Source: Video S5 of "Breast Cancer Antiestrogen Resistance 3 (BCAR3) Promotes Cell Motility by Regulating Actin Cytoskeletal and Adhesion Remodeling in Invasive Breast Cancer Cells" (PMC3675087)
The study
The authors alter the level of BCAR3 in cultured human breast cancer cells, by siRNA depletion or overexpression, and examine membrane protrusion, the actin cytoskeleton, adhesions to the substrate and Rho-family GTPase signalling.

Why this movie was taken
It is the control for a comparison with BCAR3-depleted cells. BT549 cells, which normally express high levels of BCAR3, received a non-targeting control siRNA and then a GFP-vinculin plasmid, and were plated on fibronectin (2 µg/ml) for 4 hours before imaging. GFP-vinculin marks adhesions; TIRF microscopy (60× objective) images only the region close to the glass. Single panel, greyscale, apparently inverted so that darker means more GFP-vinculin signal. No clock or scale bar is visible in the frames supplied. The caption says 3 minutes; the methods say one image every 5 s, which does not fit 135 frames in 3 minutes, so the frame interval is uncertain.

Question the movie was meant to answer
How do vinculin-containing adhesions behave over time in control cells, and does this differ between regions of the cell?

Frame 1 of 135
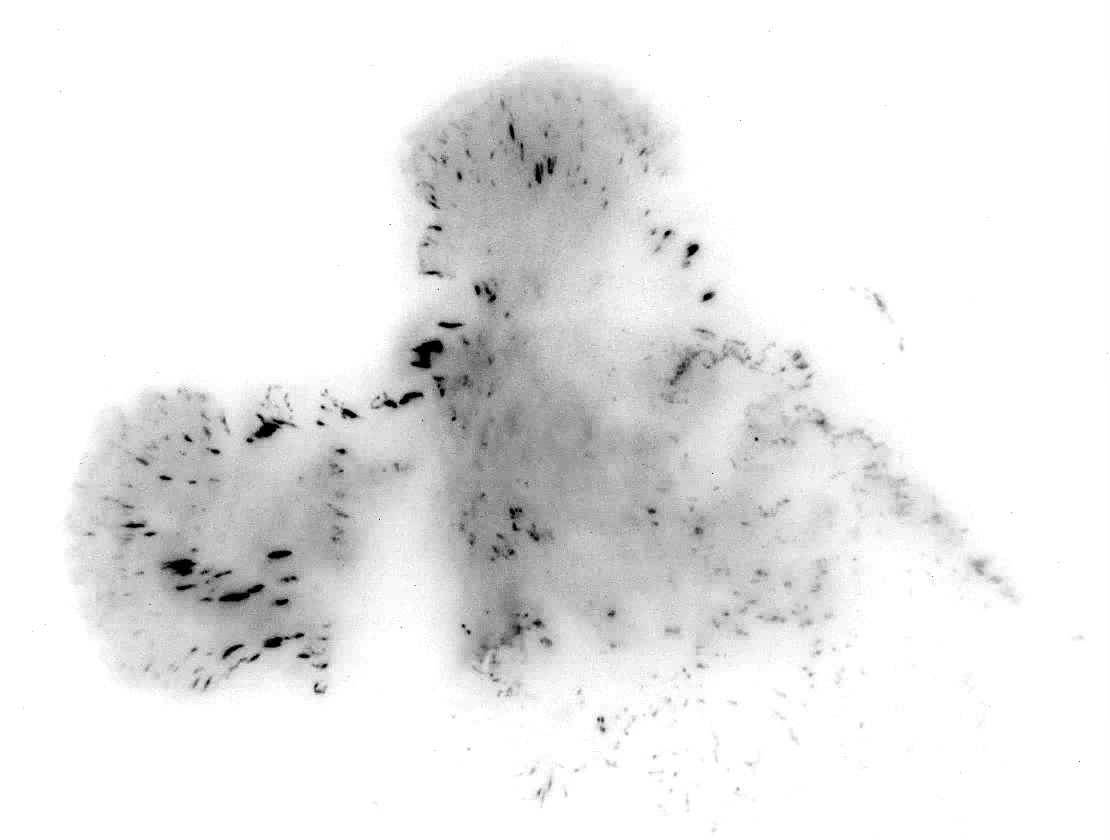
This BT549 breast cancer cell (possibly with a neighbour touching it) grips fibronectin through integrins, which talin and vinculin couple to actin. From other work, actin polymerization pushes a lamellipodium forward over small nascent adhesions. These either turn over or, as myosin pulls on talin and exposes vinculin-binding sites, recruit more vinculin and enlarge. BCAR3 binds the adhesion adaptor p130Cas and is linked to Rac signalling, so it could influence that choice. With BCAR3 intact here, the movie sets the baseline for adhesion assembly, persistence and loss in each region.

The cell has spread into at least two broad, rounded lobes that look like lamellipodia, where diffuse GFP-vinculin fills the thin cytoplasm near the glass. Fine, faint adhesions lie near their rims, with longer, vinculin-rich ones farther in, many aligned roughly toward the edge, as expected if they mature under actin pull. The largest plaques sit behind the side lobe's front and along the concave margin between lobes, where contractile bundles probably concentrate tension. Beneath the body and toward the opposite, tapering side, adhesions are smaller, weaker and scattered, perhaps a retracting or less tense region. One frame cannot show which lobes are advancing or which adhesions are turning over.

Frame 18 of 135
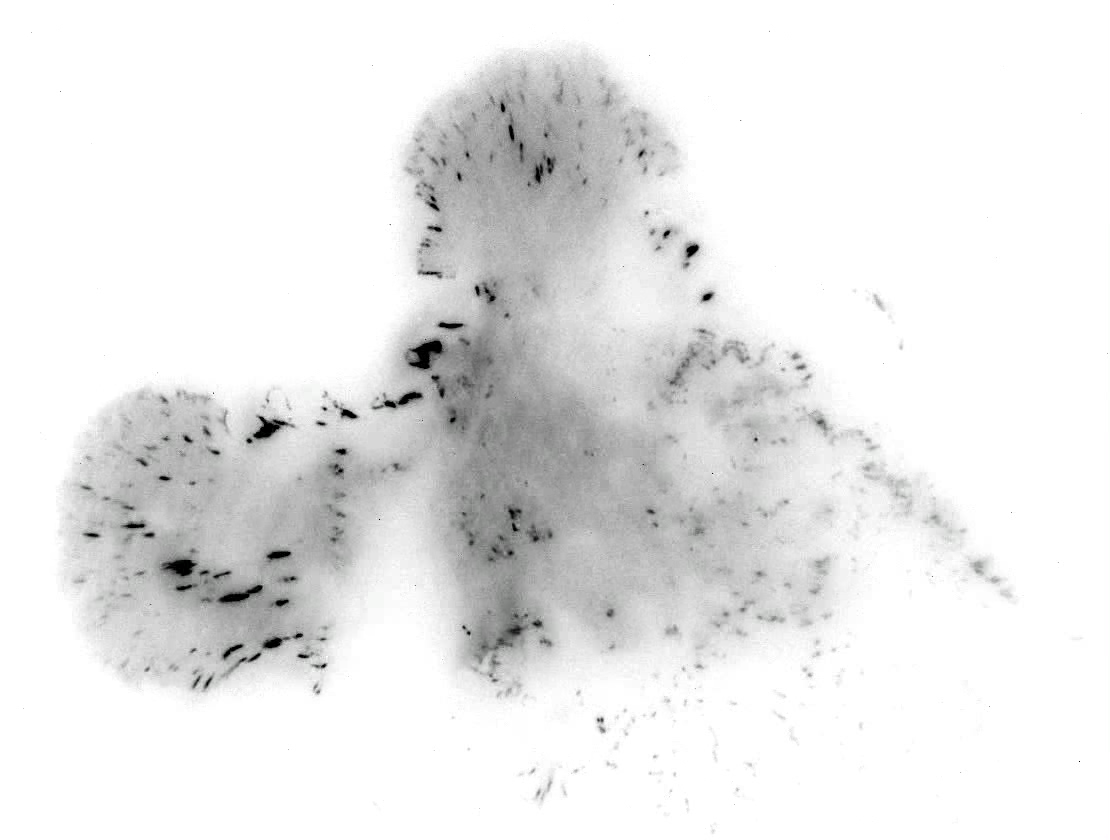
Both lobes are protruding, which identifies them as active lamellipodia: the rims of the upper and side lobes creep outward by a small fraction of lobe width while the older adhesions stay put on the fibronectin. Actin polymerization is probably driving the membrane past these anchored sites. Behind the advancing rims the cell builds new attachments. A distinct vinculin-rich adhesion appears ahead of an older pair in the side lobe, and in the upper lobe more fine, radially aligned adhesions fill the front while one near its midline strengthens. This fits integrin clusters recruiting vinculin as they engage actin. A cluster farther back in the upper lobe thins, suggesting partial disassembly, so gain and loss coexist within one lobe.

On the shoulder between the upper lobe and the tapering side, diffuse GFP-vinculin nearly doubles without forming distinct adhesions, probably because more of the underside settles close to the glass. The large plaques along the concave margin hardly change and those within the side lobe weaken only slightly, while the weak adhesions toward the tapering side persist. That side shows no clear retraction yet, so low vinculin content there does not mean rapid turnover.

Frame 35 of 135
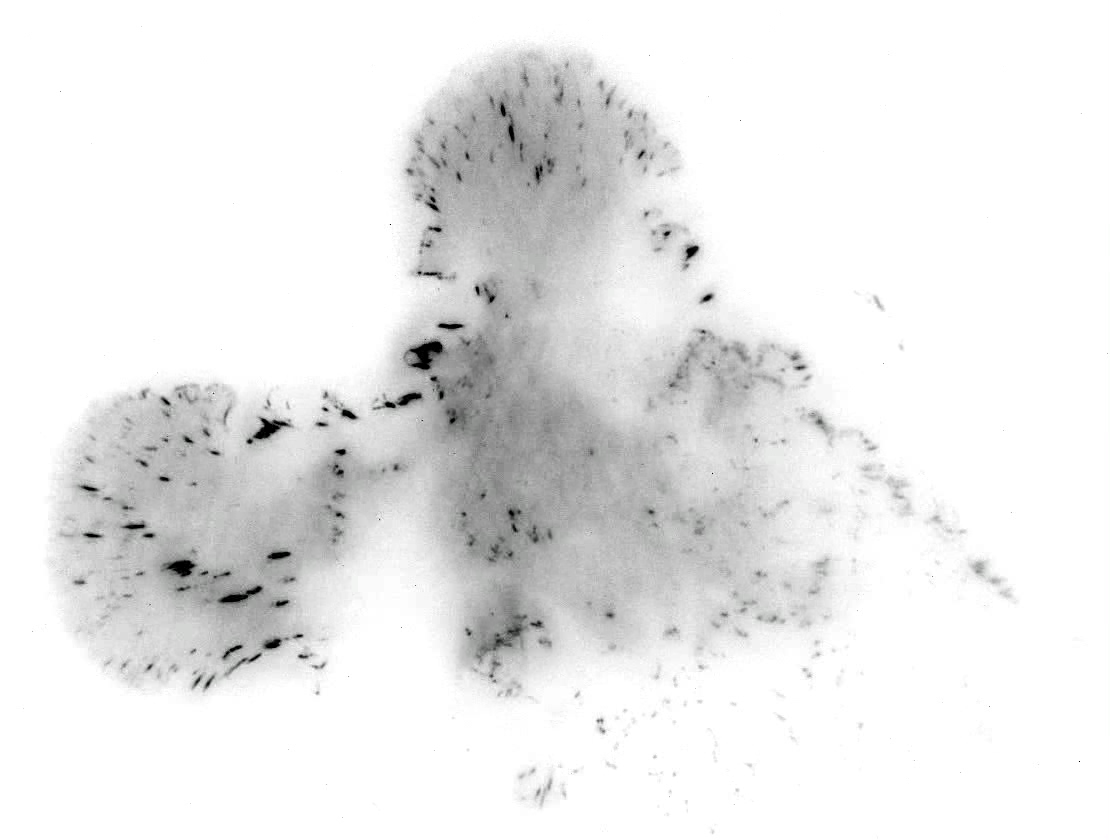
The side lobe keeps protruding at its earlier pace while the upper lobe's front becomes uneven: the shoulder facing the side lobe continues forward, the tip slows and the opposite shoulder pulls back. The cell thus controls extension locally, even within one lamellipodium. The side lobe's outer rim moves beyond adhesions that stay fixed to the fibronectin, probably through continued actin polymerization. One faint adhesion near that front becomes distinctly vinculin-rich without moving inward, consistent with reinforcement of its integrin-actin link under load. At the same time, small adhesions along the lobe's inner, trailing margin lose vinculin and the diffuse signal there recedes, suggesting detachment or lifting from the glass. At the lobe's corner beside the concave margin, a thin rounded fan with a faint vinculin rim opens.

In the upper lobe, radial adhesions strengthen along the flank and front while the older central cluster continues to thin, so adhesions mature whether or not the nearby edge advances. The largest plaques persist.

The shoulder beyond the upper lobe gains vinculin-rich adhesions, and a small fan with a faint rim appears around the peripheral cluster below the body. That fan, perhaps belonging to a neighbour, weakens the earlier idea that this whole region is retracting.

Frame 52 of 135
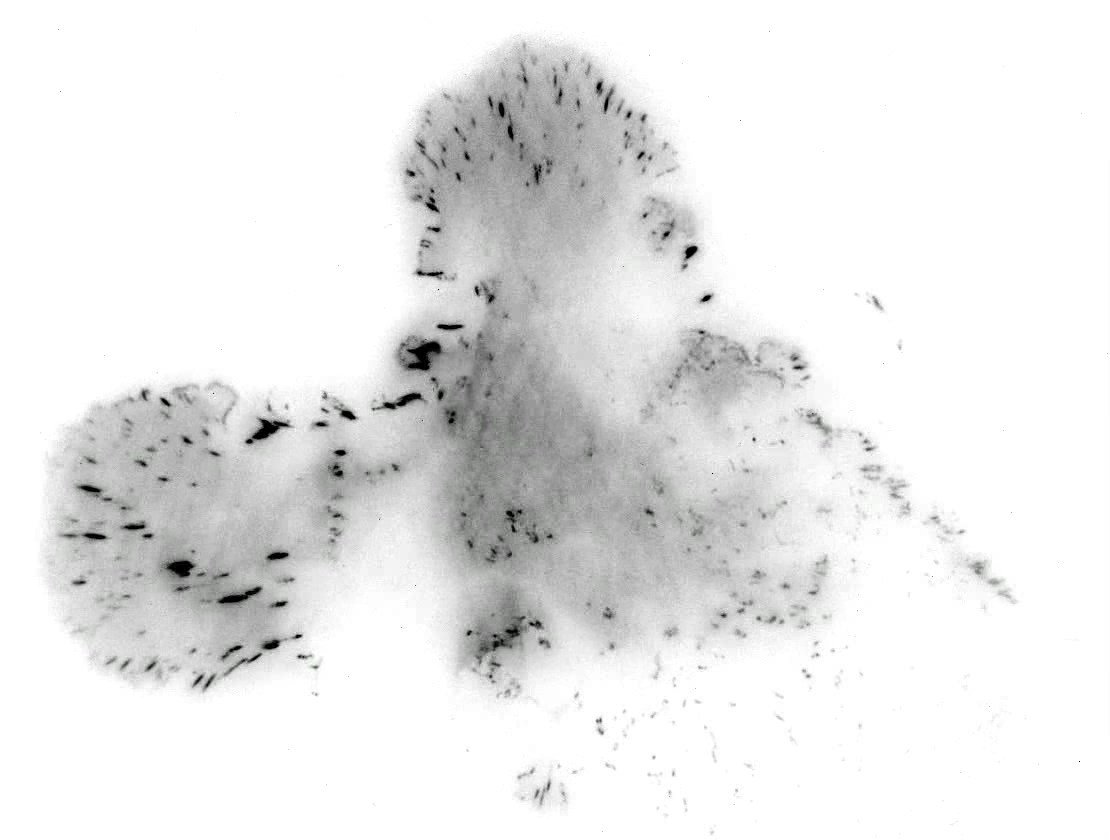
The upper lobe protrudes over only part of its front: the tip pushes out into a blunt peak and the shoulder away from the side lobe recovers, but the shoulder facing the side lobe, which had been advancing, pulls back slightly and leaves a notch. Extension and retreat therefore alternate along this edge, probably as actin assembly shifts from place to place. Behind the advancing flank, several radial adhesions lengthen and gain vinculin without sliding inward, as expected if pulling on fixed integrin clusters reinforces them; the whole image sharpens midway, so the smallest gains are uncertain.

The cell also opens small protrusions along margins that had been quiet. On the upper lobe's far flank, a thin fan of diffuse GFP-vinculin spreads around an existing adhesion cluster, and a narrower one spreads outward around the large plaque in the concave margin. Mature, probably tension-bearing adhesions therefore do not prevent new extension beside them.

The side lobe's outer rim advances about half as far as in the previous interval, and adhesions near its front gain vinculin. The big plaques persist, as does the upper lobe's central cluster, so its earlier thinning has not led to complete disassembly.

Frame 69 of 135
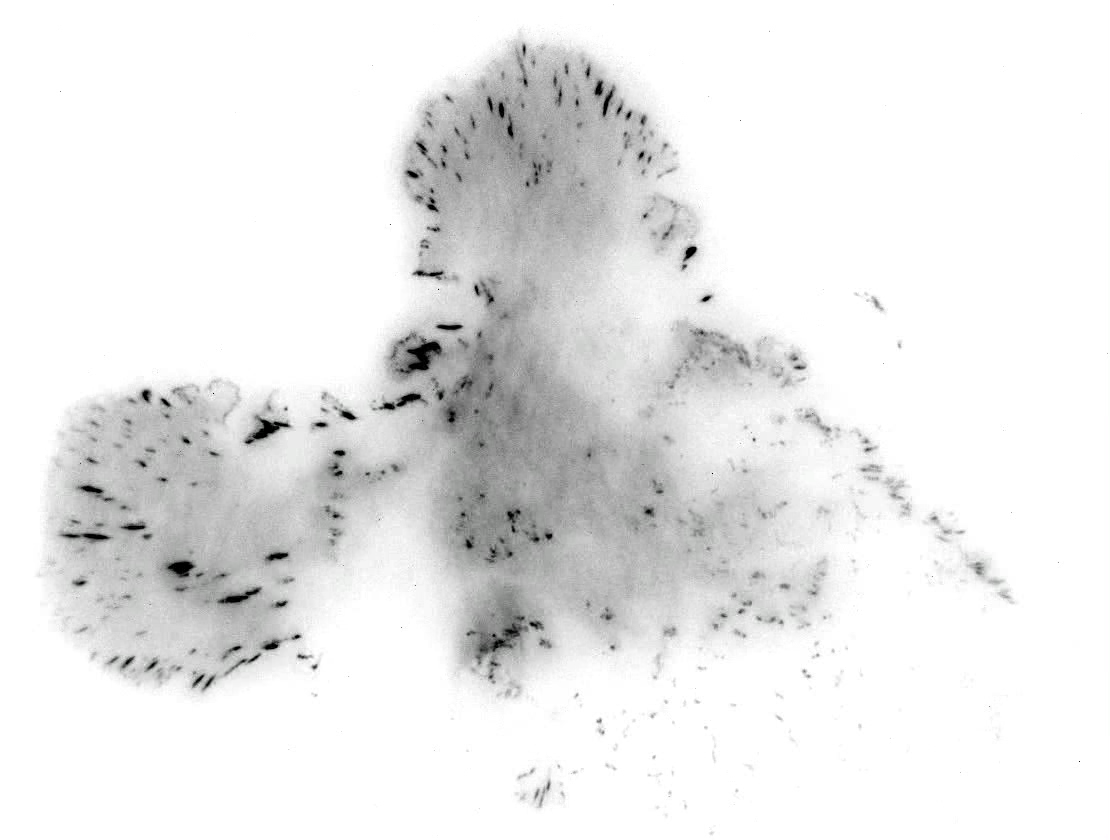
The cell is reinforcing the attachments it has made more than it gains ground. At the upper lobe's blunt peak, a thin radial adhesion now reaches the very tip, so new membrane there is being anchored soon after it extends, probably as integrin clusters engage actin and recruit vinculin. Along the side lobe, most of the outer rim nearly stalls while the paired long adhesions behind it and the short row on its lower edge gain vinculin, consistent with continued pull on fixed sites.

The small protrusions follow different courses. In the far-flank fan, the adhesion cluster loses vinculin while the thin rim persists, so those contacts are disassembling without the fan collapsing. The fan around the concave-margin plaque widens clearly, edged by faint dots, and the plaque remains. On the shoulder beyond the upper lobe, the diffuse patch that had built up earlier loses most of its inner part by about frame 60, leaving a dotted rim and some diffuse signal beside it. The underside there perhaps lifts from the glass, while contacts at the rim hold. Adhesions on the tapering side largely persist.

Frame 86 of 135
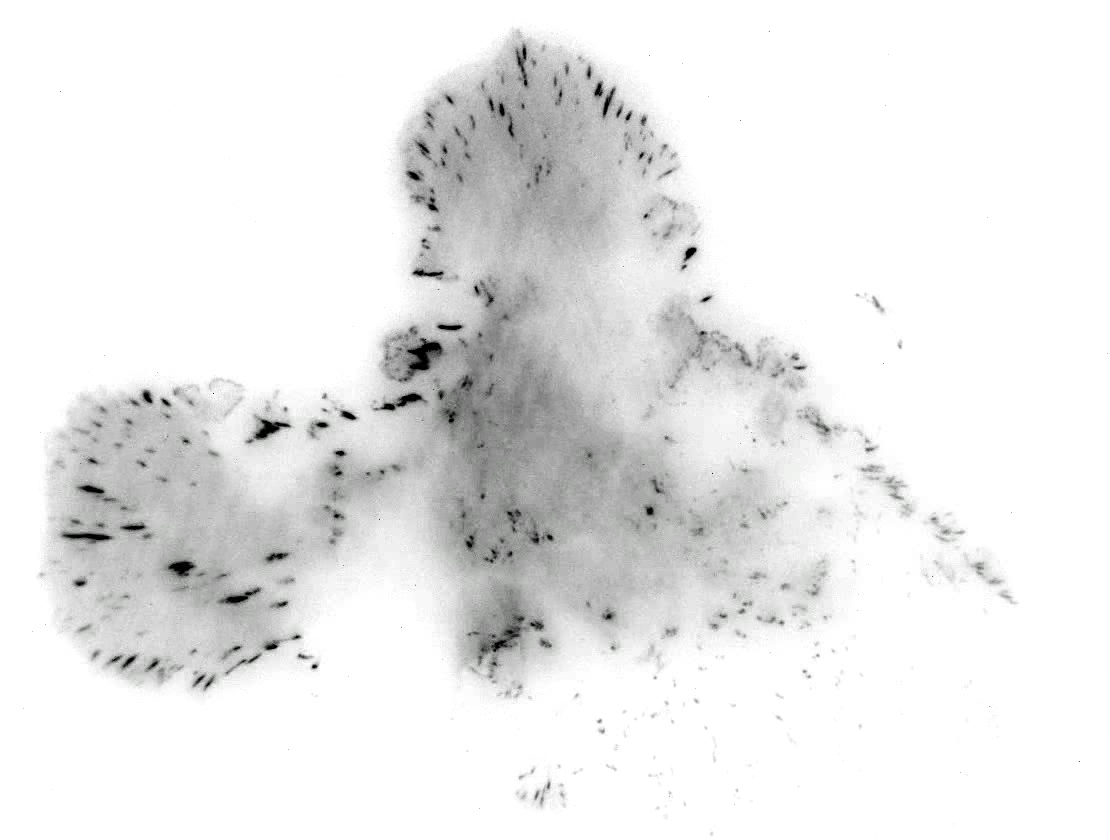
The upper lobe's notch partly fills late in the interval: the shoulder beside the blunt peak stays back until about frame 83, then surges forward. Actin assembly has probably shifted along the edge again, although this new membrane does not yet hold adhesions. At the peak, the radial adhesion thickens and gains vinculin while staying in place, consistent with a young contact maturing under pull. The lobe's older central cluster fades further, so its slow disassembly continues.

The cell also remakes thin contacts away from the main fronts. On the shoulder beyond the upper lobe, the diffuse signal left between the dotted rims thins as a small rounded lobe extends beside it, leaving a row of fine adhesions. Nearby, a faint spot widens into a rounded patch from about frame 75, perhaps a small ruffle or membrane newly touching the glass. The concave-margin fan continues outward around its persistent plaque.

The side lobe's large adhesions remain, but diffuse signal recedes behind its inner margin, suggesting that the underside lifts there without releasing the strong anchors.

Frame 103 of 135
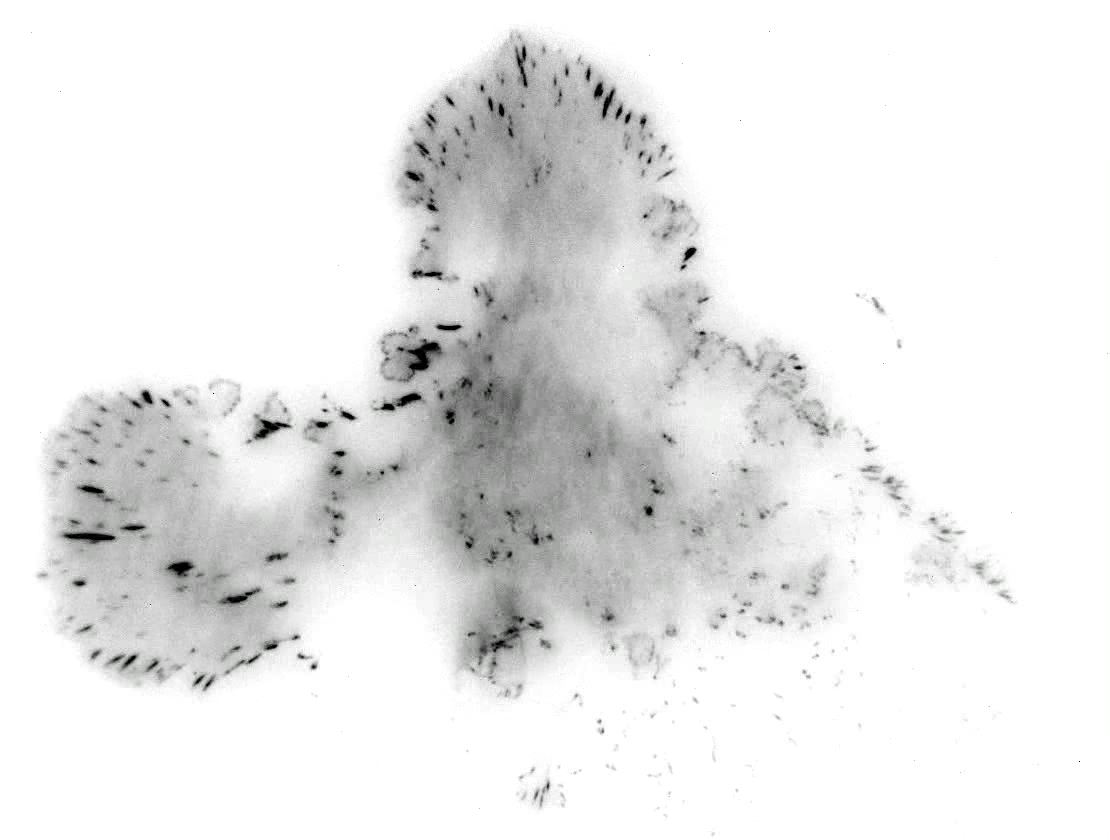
The cell now spends its protrusive activity mostly on small local fans, while the two main fronts gain little ground. The upper lobe's shoulder falls partly back after its surge, so that advance was a short protrusion-retraction cycle. The faint patch inside the far shoulder did not vanish like a passing ruffle: it spread into a broader sheet with a scalloped, vinculin-dotted rim, so it was probably membrane spreading on the glass and forming nascent contacts. Closer to the upper lobe, another thin fan widens until it reaches a small, older edge adhesion. A patch beside the tapering margin about doubles in area, and a small rounded one appears at the body's lower edge.

Along the concave margin, the fan around the large plaque stops growing but gains a sharper, lobed outline. Over the neighbouring plaque toward the side lobe, where a dotted arc had faded earlier, a thin fringe forms again. Both plaques stay put. Repeated extension beside established adhesions suggests local actin assembly there, perhaps through p130Cas-Rac signalling, which this movie cannot test.

In the side lobe, the long front adhesion gains vinculin without sliding and the other large anchors persist, although diffuse signal behind the inner margin recedes further. Long-lived anchors and rapidly remodelled thin contacts thus coexist.

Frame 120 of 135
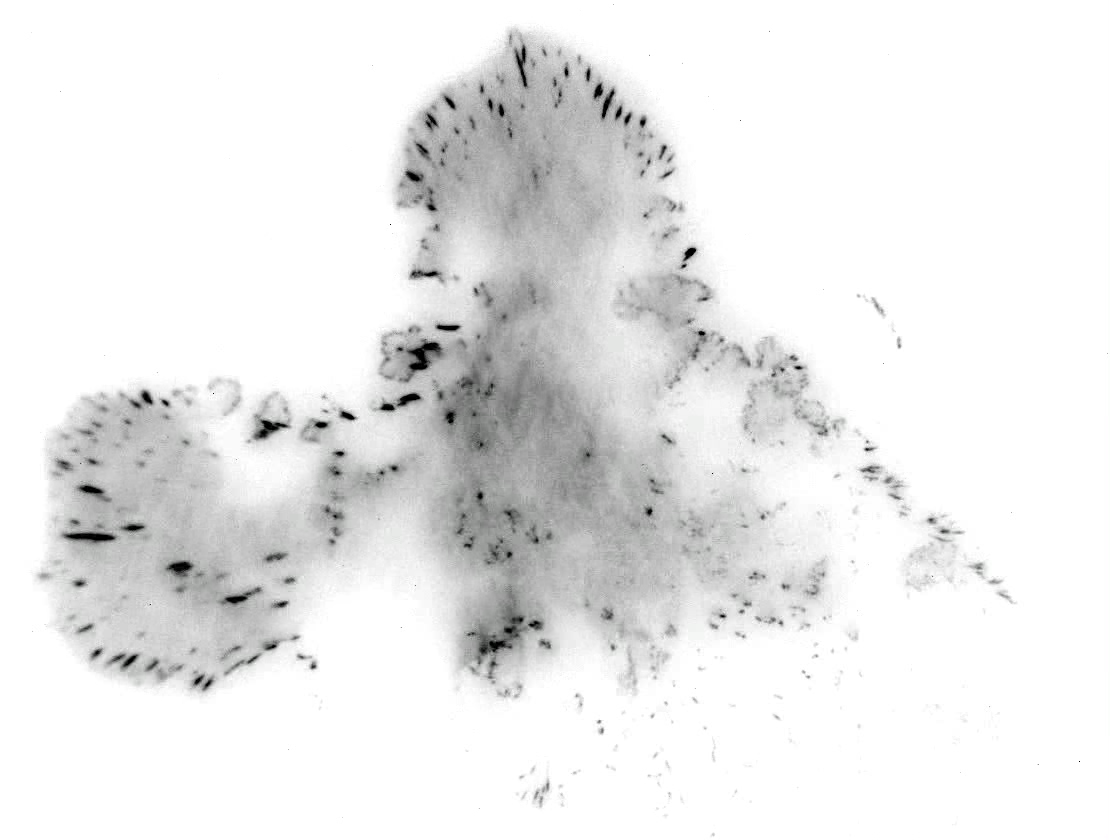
The cell is now spreading thin contacts inward beneath itself as well as outward. The fan on the shoulder just behind the upper lobe extends steadily toward the cell body, its rounded inner rim dotted with vinculin. Because this region probably already lies under the cell, the advance suggests ventral membrane newly adhering to fibronectin rather than a free edge moving forward. In other cells, waves of Arp2/3-driven actin on the underside recruit vinculin and then integrins (PMC3206032); this fan could be related, but actin is not labelled here. The far-shoulder sheet persists, and the patch at the body's lower edge becomes a narrow outward finger.

Elsewhere contact is lost. The fan on the upper lobe's far flank thins, leaving a few small adhesions, and diffuse signal beneath the body beside the shoulder falls by about a third, as expected if membrane lifts between surviving contacts. A vinculin-rich pair beneath the body also weakens, whereas adhesions along the tapering margin strengthen.

The upper lobe's peak holds its position while a thin adhesion gains vinculin ahead of its long radial one. The side lobe's long adhesions and the concave-margin plaques stay fixed and vinculin-rich, indicating much slower turnover there than in the fans.

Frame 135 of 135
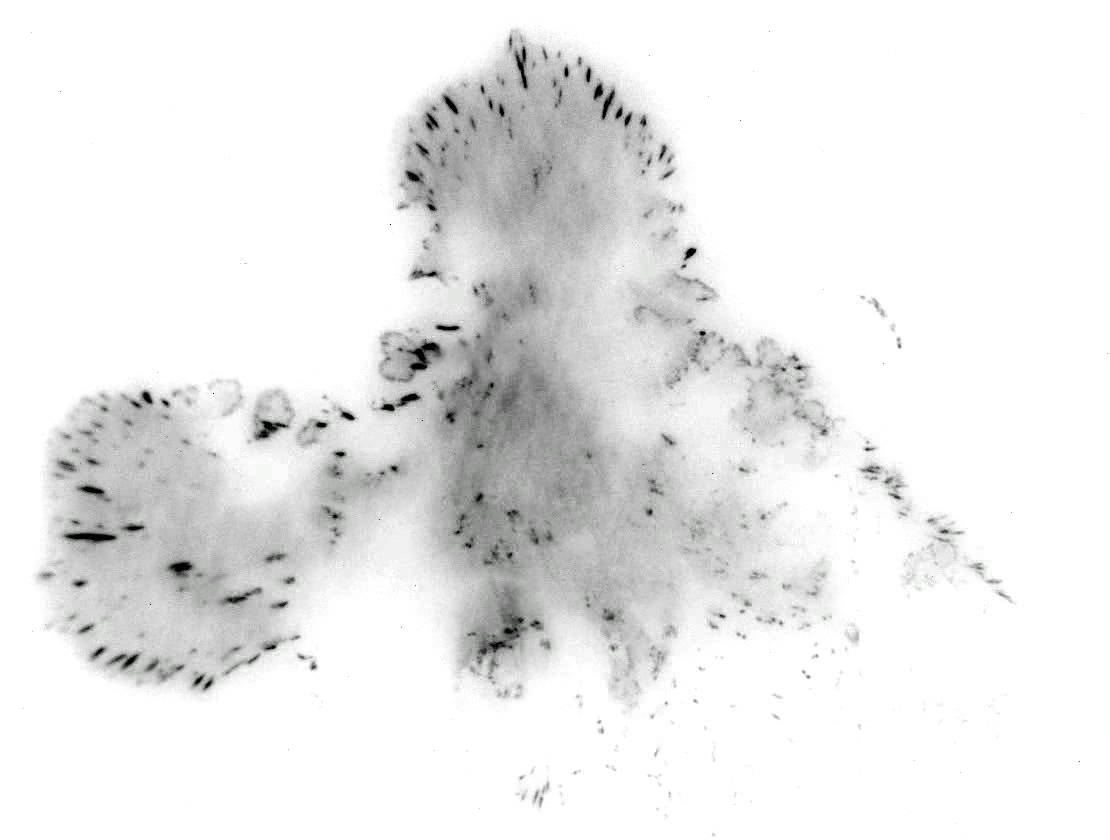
The cell partly takes back one of its newest thin contacts while keeping its strong anchors. The inward-spreading fan behind the upper lobe loses about half of its diffuse GFP-vinculin above the surrounding signal, mostly in the first ten frames, leaving a thin, dotted inner rim, some edge contacts and a weaker interior. The membrane probably lifted from the glass between them, so much of this fan's steady advance did not make a lasting attachment. The far-shoulder sheet persists, but its rim becomes less distinct. The fan beside the tapering margin also largely persists, with a clearer rim, and the adhesions along that margin remain stronger than at the start.

Elsewhere the cell still extends: the fringe over the plaque nearest the side lobe rounds outward, and the finger below the body lengthens and broadens. The upper lobe's front holds, its radial adhesions fixed. Most large side-lobe adhesions persist too, although one toward its inner side weakens.

Adhesion behaviour is therefore regional in this control cell: long-lived at lobe fronts and the concave margin, more variable in the thin fans. Whether BCAR3 sets that pattern requires the depleted cells.

